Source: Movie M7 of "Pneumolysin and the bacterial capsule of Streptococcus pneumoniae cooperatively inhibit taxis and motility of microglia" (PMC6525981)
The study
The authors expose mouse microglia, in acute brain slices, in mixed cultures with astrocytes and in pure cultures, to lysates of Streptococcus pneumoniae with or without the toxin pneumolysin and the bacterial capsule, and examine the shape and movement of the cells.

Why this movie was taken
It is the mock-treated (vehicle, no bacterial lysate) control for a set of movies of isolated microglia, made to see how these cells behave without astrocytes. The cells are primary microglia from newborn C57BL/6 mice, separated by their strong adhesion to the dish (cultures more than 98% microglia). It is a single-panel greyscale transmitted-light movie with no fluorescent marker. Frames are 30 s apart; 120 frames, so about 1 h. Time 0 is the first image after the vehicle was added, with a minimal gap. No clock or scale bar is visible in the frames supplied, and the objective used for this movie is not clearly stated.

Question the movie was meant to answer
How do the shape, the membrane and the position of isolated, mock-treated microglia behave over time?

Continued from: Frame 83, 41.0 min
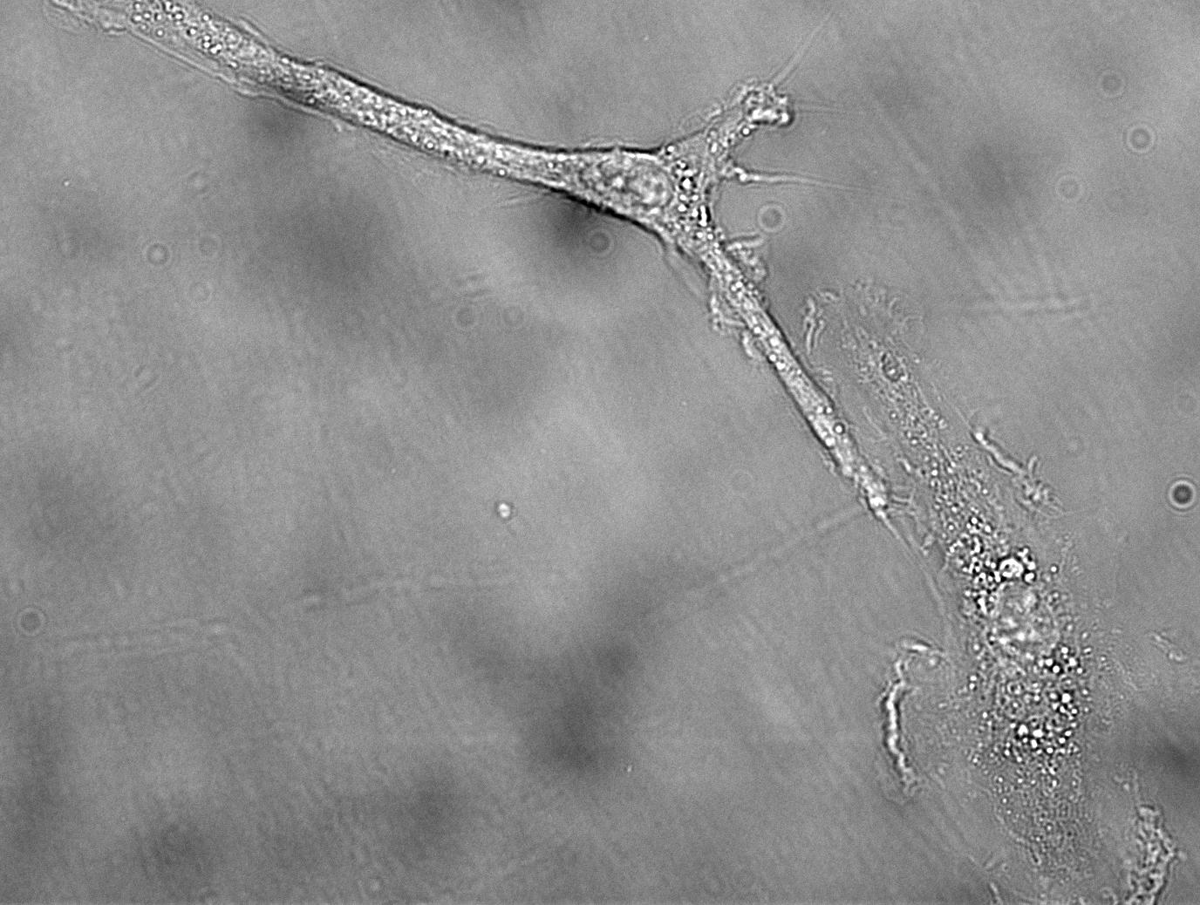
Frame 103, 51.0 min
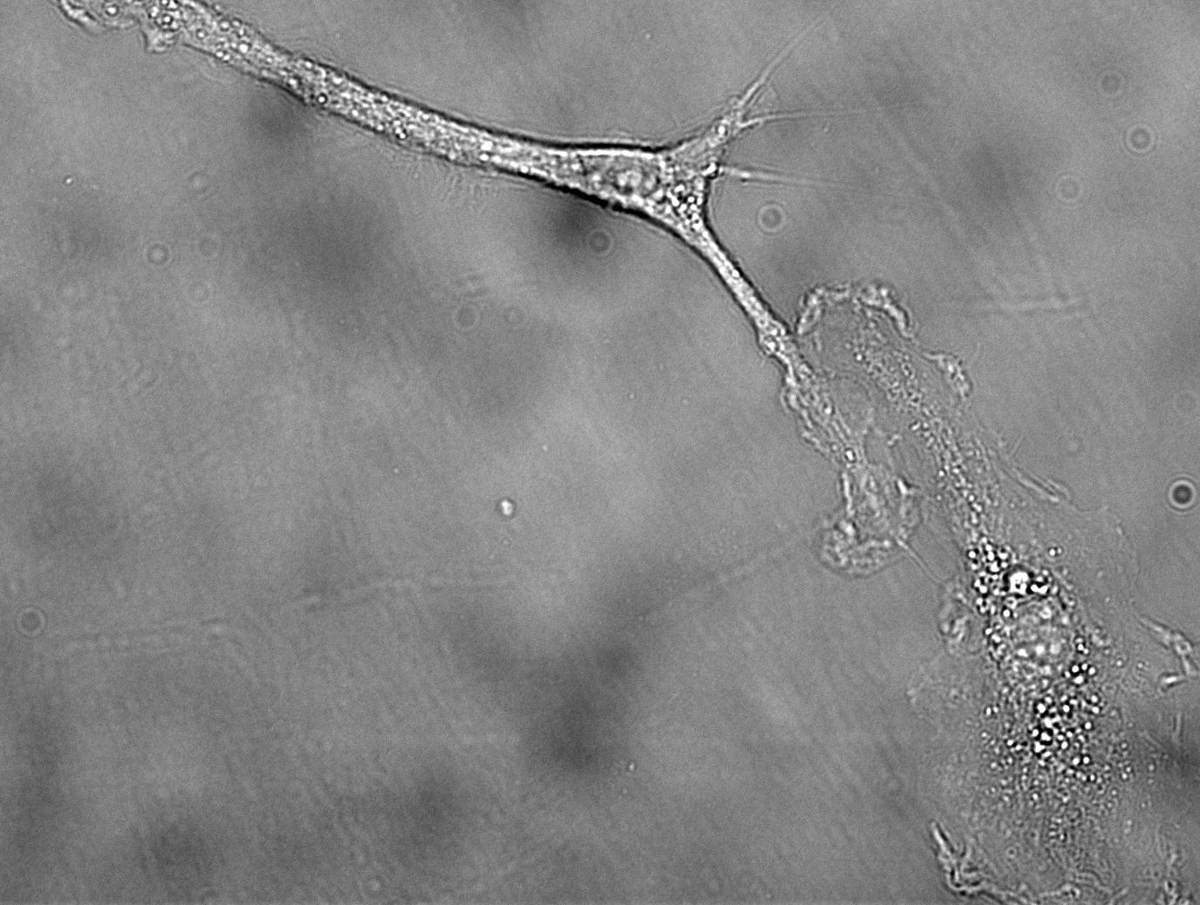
The stretched microglia has re-expanded the end of its long process, so the rod seen at 41 min was a temporary contracted state. The distal half is again a thin, ruffle-edged lamella beside the neighbour's arm, reaching slightly beyond the rod's thick end, while the shaft nearer the body has become narrower and lost its side ruffles. Cytoplasm has probably been redistributed into the lamella by actin-driven spreading, with actomyosin tension keeping the shaft taut. The upper branch has lost its ruffled knob but keeps its filopodia, so exploration continues there.

The flatter microglia has meanwhile fanned the tip of its arm into a broad sheet with a thick ruffled rim, which spread by about 47 min, folded back and has now risen again against the neighbour's process. Both cells therefore protrude where they meet, although adhesion there cannot be told from overlap. On the side facing its neighbour, a long curled fold rose at about 48 to 49 min and has shrunk to a small ruffle beside the nucleus, while a faint sheet remains on the free side. The nucleus and granules have shifted slightly farther toward the far lamella, consistent with slow translocation. Both cells remain intact and active.

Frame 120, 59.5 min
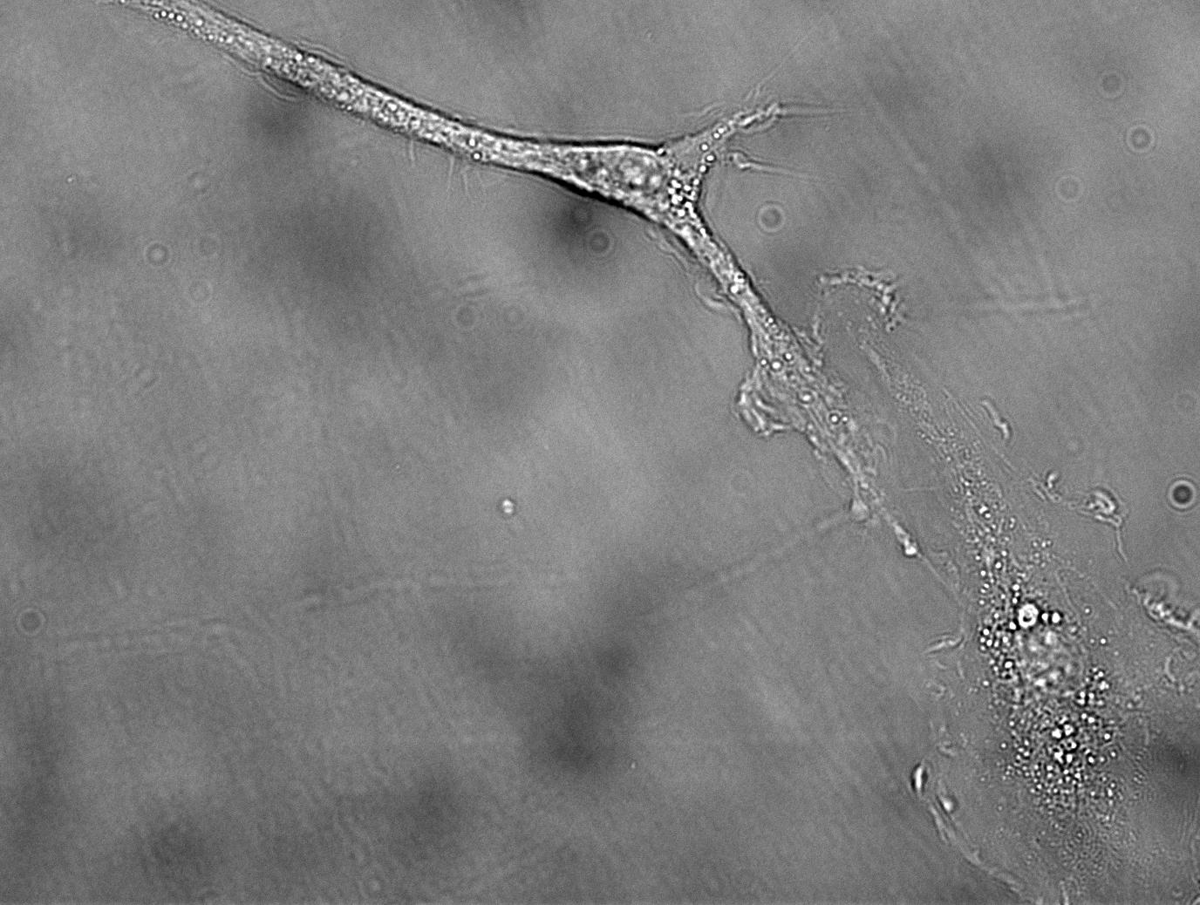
The stretched microglia is shifting cytoplasm and ruffling back along its long process. Its spread end lasted until about 56 min, then tapered into a narrow point with a small knob, while the shaft that was thin at 51 min has thickened and carries distinct refractile vesicles, and a ruffled lobe now folds out midway along it. Probably Rac-type actin assembly has moved nearer the body as the tip lost lamellar support. In the last minute, a thin veil also opens at the process base. The opposite arm has smoothed and lost its side ruffles, and the longest filopodium on the upper branch has thinned to a faint thread.

The flatter microglia's nucleus and brightest vesicle have moved another 0.4 nucleus length or so toward the far lamella, the fastest step yet, strengthening the case for slow translocation. Its membrane turns over much faster: at about 56 min a long curled ruffle rose on the side facing its neighbour and broke up within a minute. Its arm beside the neighbour has thinned, yet its tip rebuilds a ruffled rim within about a minute, so the rear-facing end still protrudes.

After an hour in vehicle, both cells remain intact and continually remodel their membranes, with only modest displacement of their bodies.

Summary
Isolated microglia keep exploring by coupling local protrusion, probably driven by branched actin, to contraction and release of adhesions. Within the first 1.5 min, the flatter cell extended, folded and withdrew sheets between images 30 s apart while its body stayed put; turnover may be faster than this sampling shows. From about 5 min it held a broad far lamella, while its arm and side sheets kept rising and collapsing. After about 21.5 min its nucleus and granules moved slowly toward the far lamella, by about 1.3 nucleus lengths by 59.5 min, measured against debris on the dish.

The stretched cell drew back the tip of its long process by about 5.5 min. That end then switched repeatedly between lamella (12, 31.5 and 51 min) and a narrow form (the rod at 41 min, the tapered point at 59.5 min), when ruffling had returned nearer the body. The sideways shift of its body in the kymograph is mostly drift of the whole field, which debris shares. With drift removed, the body narrows modestly and its edges wander by no more than about a quarter of its width, without a clear net shift. This fits tension balanced by adhesions that hold the body while the processes remodel. Both cells stayed intact.

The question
Mostly answered for these two cells. Mock-treated microglia change shape continually yet move their bodies little. Membrane turnover is clear at 0–1.5 min and recurs throughout. Shape is reversible in the process of the stretched cell (31.5–59.5 min), but the flatter cell spreads progressively (0, 21.5 and 59.5 min). Position differs between them: the flatter cell's nucleus travels after 21.5 min, whereas the stretched cell's body stays nearly fixed once field drift is removed. Only two cells can be followed, the flatter one outgrows the field, and there is no scale. Without a pre-vehicle period, early spreading could be a response to handling. Effects of lysate, pneumolysin or absent astrocytes cannot be judged from this movie alone.

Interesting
1. The flatter cell's arm tip stays near its original place while its nucleus moves away, so the arm lengthens and still fans into ruffled sheets (47, 51 and 59.5 min). Its rear adhesions may release more slowly than its front advances. Elongation is clear, the cause uncertain. Paxillin imaging with mild myosin inhibition would test this.

2. The stretched cell's process repeatedly remodels alongside its neighbour, leaving a thin thread at 41 min. It could be a retraction fibre on the dish or a cell-cell tether. A beaded thread also ran from the third cell toward the flatter one and bent slack at about 4.5 min, before the third cell withdrew. Confidence is low, because overlap hides contact. Two membrane labels with interference reflection microscopy, or moving the neighbour away, would distinguish them.

3. The flatter cell's granules spread from a dense cluster, while one large bright vesicle, probably the same one throughout, stays beside the moving nucleus. Flattening may disperse lysosomes or lipid droplets while a large endosome or phagosome stays near the nucleus. Confidence is moderate for dispersal, given focus changes, and low for identity. LysoTracker, BODIPY and dextran uptake in z-stacks would identify them.

